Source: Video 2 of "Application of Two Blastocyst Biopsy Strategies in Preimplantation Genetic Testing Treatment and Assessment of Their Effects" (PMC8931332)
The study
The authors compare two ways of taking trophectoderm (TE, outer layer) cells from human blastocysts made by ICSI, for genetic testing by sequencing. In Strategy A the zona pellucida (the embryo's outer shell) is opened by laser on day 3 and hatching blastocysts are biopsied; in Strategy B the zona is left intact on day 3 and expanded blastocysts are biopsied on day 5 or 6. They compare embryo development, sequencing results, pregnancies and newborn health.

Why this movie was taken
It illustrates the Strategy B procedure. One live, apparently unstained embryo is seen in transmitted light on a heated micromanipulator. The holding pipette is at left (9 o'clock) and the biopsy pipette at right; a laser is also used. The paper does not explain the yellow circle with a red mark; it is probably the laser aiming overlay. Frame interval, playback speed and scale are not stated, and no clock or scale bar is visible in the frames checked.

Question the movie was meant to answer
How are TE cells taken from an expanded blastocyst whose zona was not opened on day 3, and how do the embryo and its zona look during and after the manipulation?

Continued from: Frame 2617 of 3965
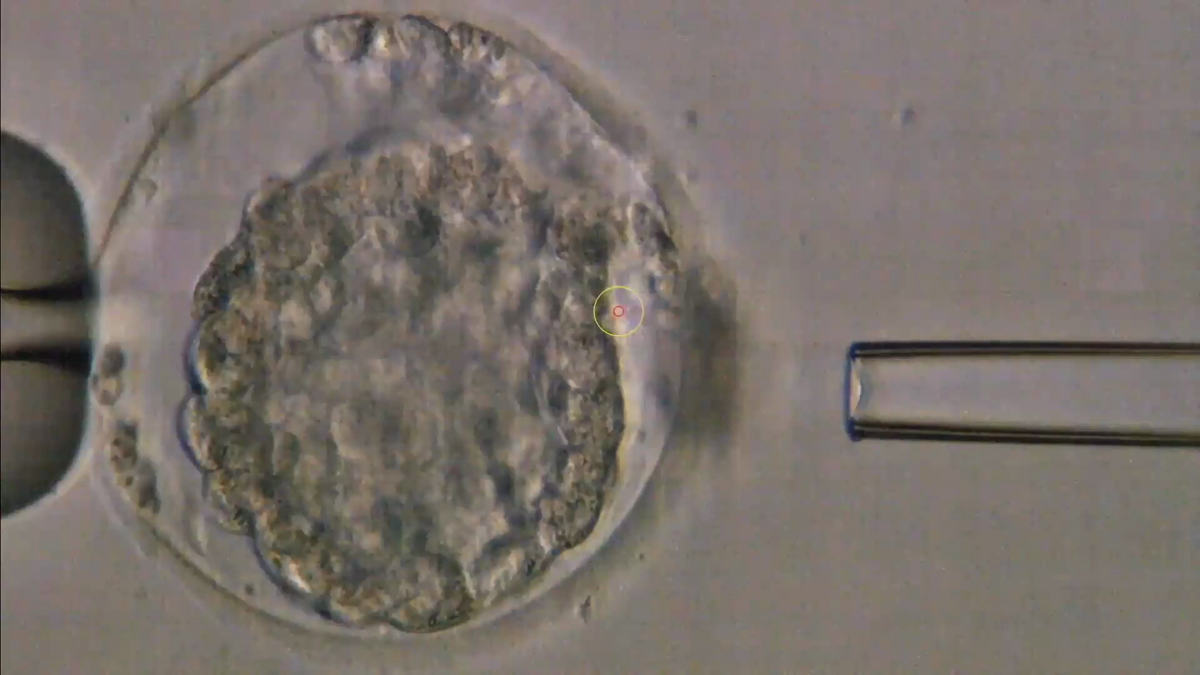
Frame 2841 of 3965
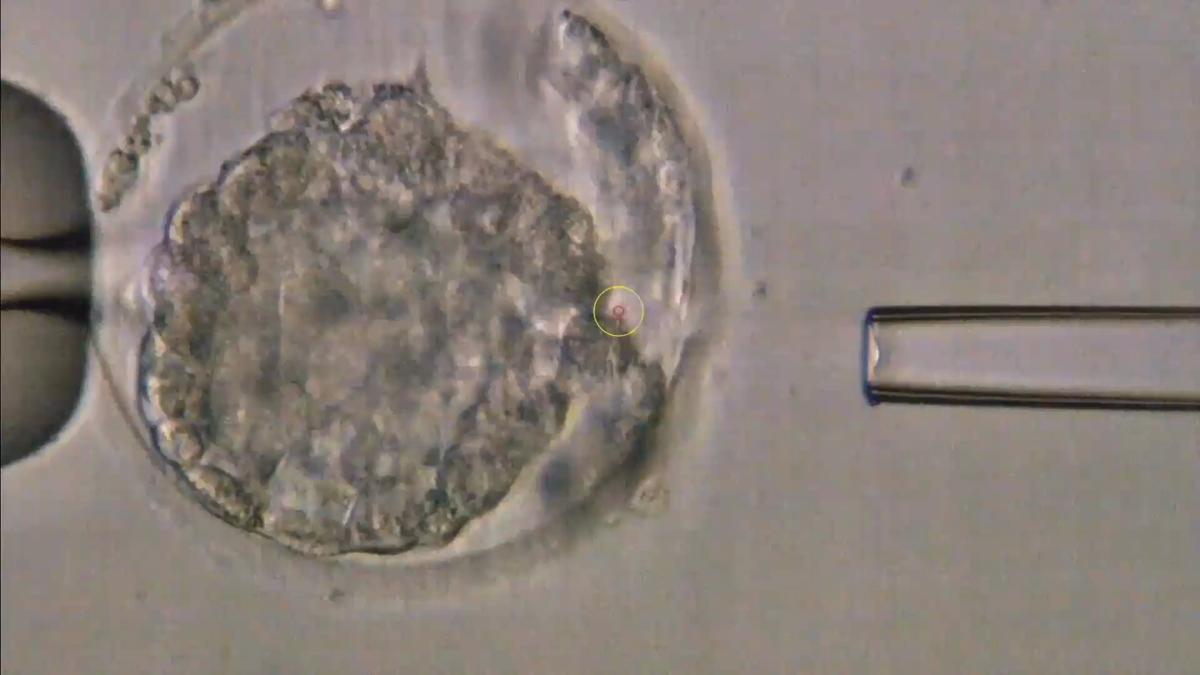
The collapsed TE is still anchored to the zona at a few points, so its retraction is incomplete. The biopsy pipette passes beneath the embryo, and by the time it returns the embryo has rolled roughly an eighth of a turn. The possible tether near the aiming mark travels with the roll and now reads as a granular bridge from TE to zona, strengthening that interpretation. The rounded cells or fragments along the inner zona and the outside material turn by a similar amount, so shell and contents rotated together.

A second part of the TE wall is drawn into a sharp point, with a fine strand reaching into the gap. This probably marks tension at a residual adhesion or stretched membrane process, resisting cortical contraction or elastic recoil; tilt or refocusing may merely have exposed it.

After the roll, the TE body neither re-expands nor clearly shrinks, so net fluid exchange remains small. The mark now overlaps the TE margin beside the bridge, but no breach or aspirated cell is visible.

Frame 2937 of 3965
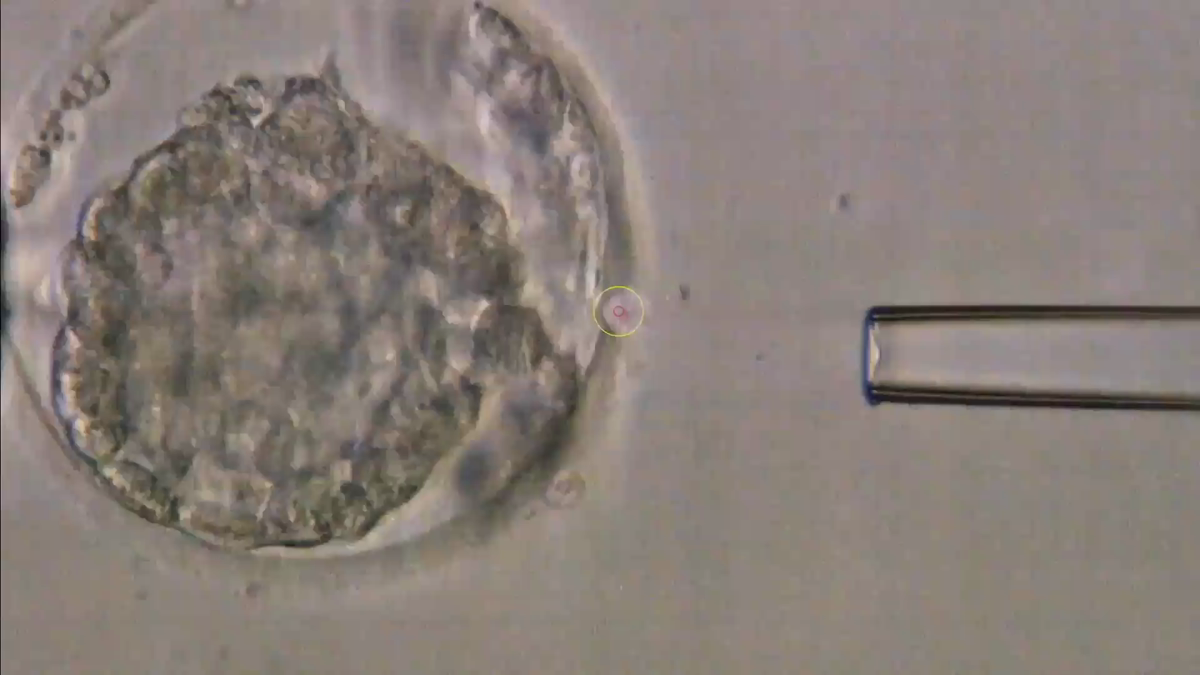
The collapsed TE stays in a steady state: its width, the sharp point with its strand, and the granular bridge to the zona are all unchanged within measurement error, so neither re-expansion nor further detachment is visible. Tension at the residual attachments is therefore not enough to pull them free over this interval.

As the holding pipette pulls the embryo away from the biopsy pipette and then returns it slightly, the TE follows the zona without visible lag. Bridges, contact along the lower wall and viscous fluid in the gap could all couple them.

The aiming mark now lies on the zona just beside the bridge. Unlike at the first target, most of the TE has withdrawn, so a pulse here should heat the main body less, though the bridge and the material lining the inner zona remain exposed. The shell still looks continuous, with no visible sign of a pulse.

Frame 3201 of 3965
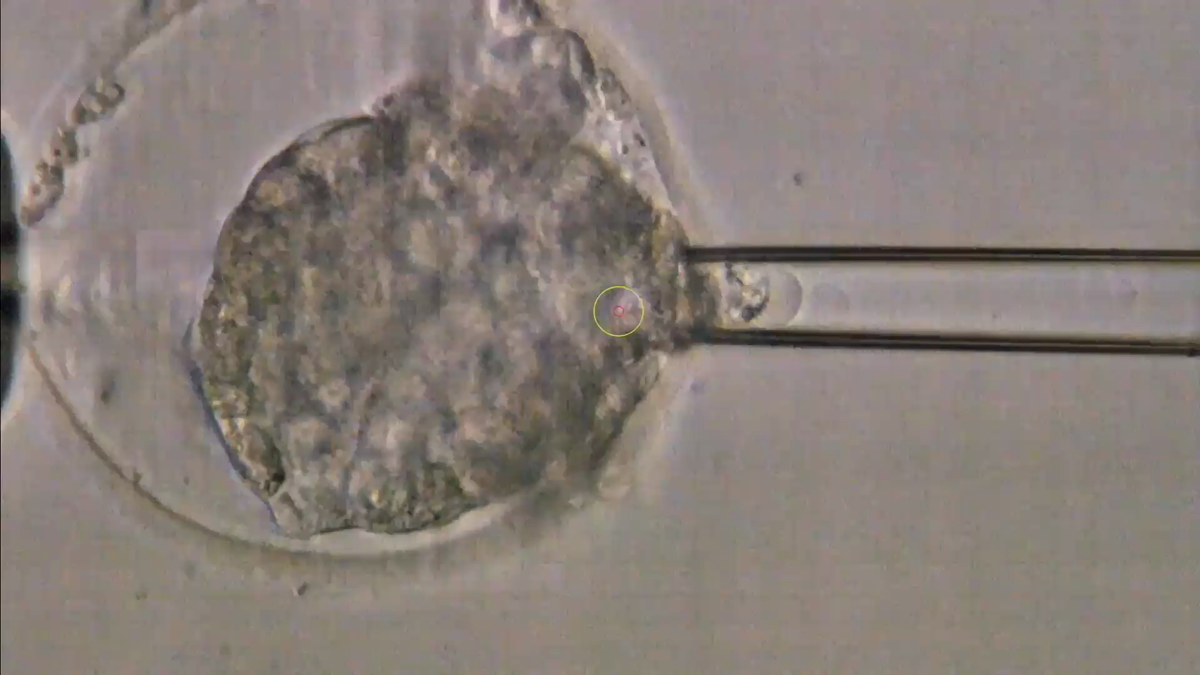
The zona is now breached, and the TE responds to suction as a connected sheet. The biopsy pipette dents the shell at the aimed site more than once, then passes inside while the zona beside it recovers its curve. A laser pulse had probably opened or weakened this spot, though none was caught.

The TE holds against the first attempt: the tip presses on it and draws back empty, still within the shell. On the second, material from beside the former bridge enters the pipette: a granular clump capped by a smooth, clear dome, probably a bleb where membrane lifted off the actin cortex, or a swollen cell. As the pipette withdraws, the whole collapsed embryo follows, sliding toward the opening and leaving a wide gap on the holding side. E-cadherin junctions and desmosomes probably carry this pull between cells. The zona is drawn toward the pipette, so it bears load too.

The rounded cells lining the zona near the holding pipette stay behind, supporting their separation from the TE. No biopsy has detached, and some aspirated material could be fragments rather than intact TE cells.

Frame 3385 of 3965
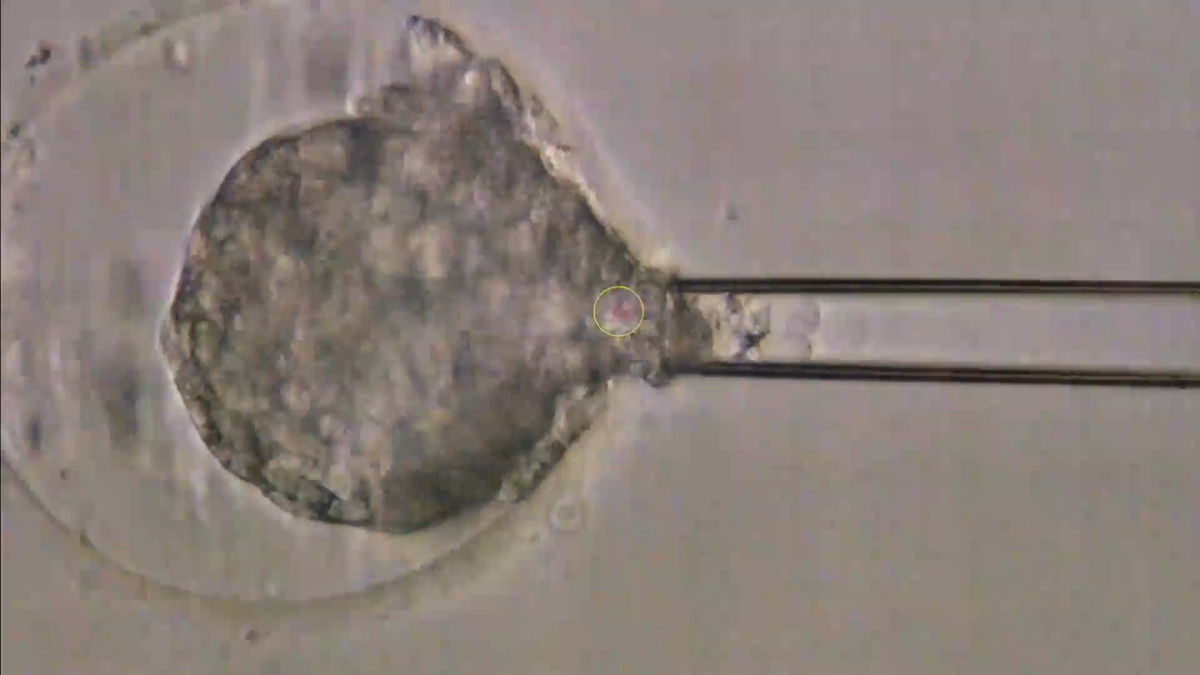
The TE is being stretched into a tapering neck that leads out through the zona opening, yet its cells stay joined. The biopsy pipette first eases forward, then withdraws, and the rounded embryo becomes a teardrop. The tissue probably bears this load through cell junctions and their actin and keratin networks. Later, embryo and pipette shift together and the neck persists, so it has not been cut.

Under this pull, the TE's lower wall loses its pointed contact with the zona early on, rounds up and opens a gap there. That residual attachment was probably weaker than the cell-cell junctions, although tilt may add to the effect. The upper shoulder remains close to the zona, which is drawn into a cone toward the pipette.

The aspirated clump advances only slightly. Its clear dome breaks up late into smaller, rounder lobes, favouring membrane blebs over one swollen cell and suggesting mechanical or heat damage. The aiming mark lies over the base of the neck, a likely site for cutting, but I see no severed junction.

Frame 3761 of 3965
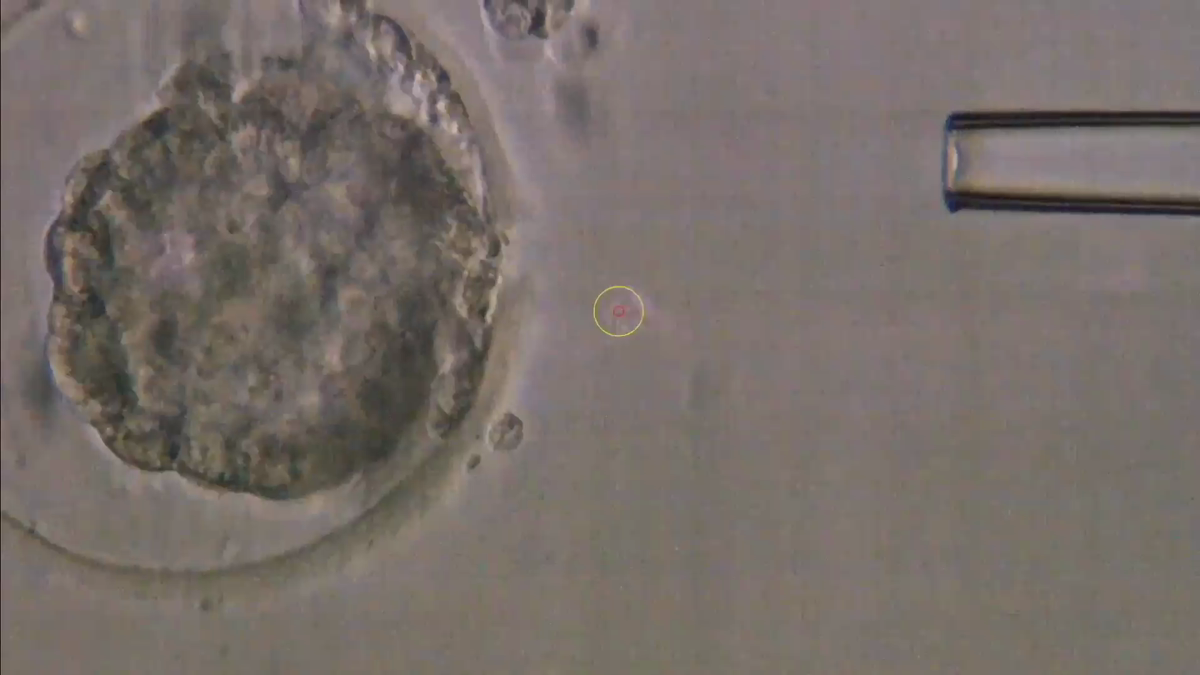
The TE has given up its biopsy: the neck fails, and the remaining embryo recoils as a coherent body. More tissue first enters the pipette; the neck then pales and thins to a few strands, with loose fragments between the separating ends. Laser heating probably weakened cells and junctions near the aiming mark while pulling tore the rest, but no pulse is visible. A clear bleb at the cut end suggests local membrane damage.

Once the load is gone, the zona cone springs back into a curve. The stretched TE rounds up, and its smooth holding-side edge becomes scalloped as cell tension relaxes. A small stump stays at the breach, flattening slightly and perhaps plugging it. The blastocoel does not visibly re-expand, so neither sealing nor renewed pumping can be judged yet.

The freed tissue shoots deep into the pipette and out of view. It then reappears outside as a curved, granular column about as wide as the pipette bore, still capped by clear, rounded blebs at one end. This match makes it almost certainly the expelled biopsy, which holds together as one piece and drifts toward the zona. Viability cannot be read from shape alone.

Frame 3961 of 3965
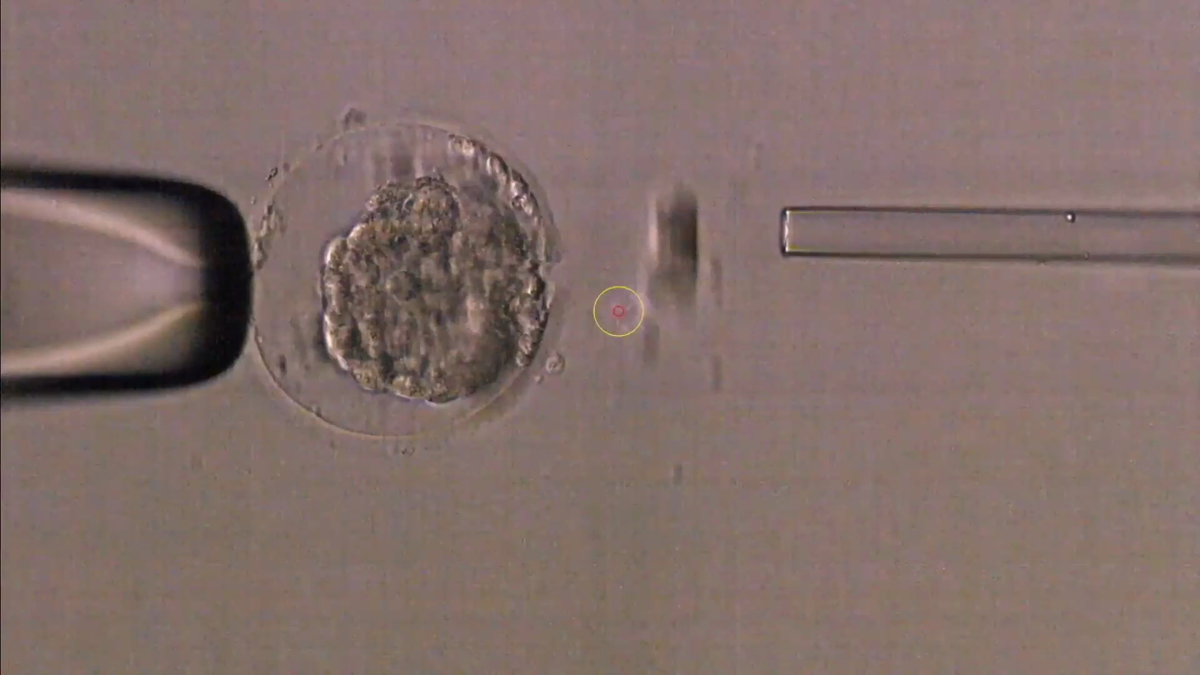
The remaining embryo stays collapsed but cohesive, while the tissue taken from it now lies free outside the zona. Allowing for the return to a lower-power objective, the trophectoderm (TE) body keeps its size, about three-quarters of the zona's width, so its pumping has not visibly refilled the blastocoel. It still sits toward the breach, with the widest gap on the holding side, perhaps held by the remaining stump. The zona stays nearly round, with only a small local irregularity there.

The biopsy can be followed through the objective change, because an elongated clump lies at the same bearing from the breach and, allowing for magnification, the same distance. It shifts past the still embryo toward the biopsy-pipette side, then comes to rest. It sharpens briefly as the zona blurs, so it lies at another depth, probably on the dish floor. It remains one piece, but I cannot count its cells.

In other work, none of the biopsied blastocysts had re-expanded within an hour, but more than 96% had at least partly done so after three hours or longer (PMC5628850), which fits the time needed for junctions to reseal and pumping to continue. This movie ends too early to show that recovery, or to judge viability.

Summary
This human blastocyst behaves as a pressurised epithelial sphere inside an elastic shell. TE ion pumping, known from other work, fills the blastocoel, and the TE seal keeps the zona filled through frame 545. A TE cell under the aiming mark abruptly shrinks and turns granular just after frame 330, probably laser-injured, yet the cavity holds pressure. During repeated pipette pushes (to 1025) the wall rounds up again and the diameter changes by no more than about 3%. A first slit between TE and zona opens beside the treated cell after a deep push (about 1107–1114); by 1505 the separation has spread, and by 2465 the TE has withdrawn around most of the circumference, its cells rounded and crowded as wall tension falls. The zona springs back from its dent by 2617. The TE then stays about constant, still tethered at a few points (2841–2937). By 3201 the zona is breached and, on a second attempt, TE-side material is aspirated; the tissue stretches into a neck (3385), which fails by about 3585, and the remaining embryo recoils. The biopsy is expelled as one coherent column (about 3641). At the end (3961) the embryo is cohesive but not re-expanded.

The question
The movie answers this in large part. The TE is first collapsed away from the zona (about 1114–2465), probably by a leak at laser-weakened junctions plus squeezing; in other work one laser shot at a TE junction is enough to shrink a blastocyst (PMC9216213). The shell is then breached at a site where most of the TE has withdrawn (2937–3201). TE-side tissue is drawn out, stretched and severed (3385–3585), probably by laser and pulling together, then released outside the zona. During manipulation the zona dents, cones and springs back; afterwards it is nearly round, with a small irregularity near the breach, and the embryo remains collapsed (3961). No pulse was caught in the frames examined. Cell number, TE purity, ICM position, recovery and viability cannot be judged.

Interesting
1. The zona keeps nearly its initial size at matching magnification (121, 3961), although the TE narrows to about three-quarters of it. Blastocyst expansion may remodel the shell permanently, beyond elastic stretch. I am moderately sure of the size, less of the cause; slow relaxation is possible. Test: track zona diameter and thickness for hours after collapse, with micropipette stiffness measurements.

2. Rounded bodies stay on the inner zona while the TE retracts and is pulled (2937, 3201, 3961). They may be cells excluded from the embryo, possibly genetically different. Separation is fairly certain, identity is not. Test: DNA and membrane staining, then sequencing them separately from TE and ICM.

3. The TE cell changes just after frame 330, but the wall separates beside it only after a deep push near 1107. Neighbours may hold the seal until strain opens weakened junctions. A vesicle cluster starts drifting toward that cell as it changes, yet its even pace, still neighbours and the steady diameter argue against bulk outflow. The order is fairly certain, the cause tentative. Test: image tight junctions and a fluorescent cavity tracer in research embryos given laser, pushing, both or neither.

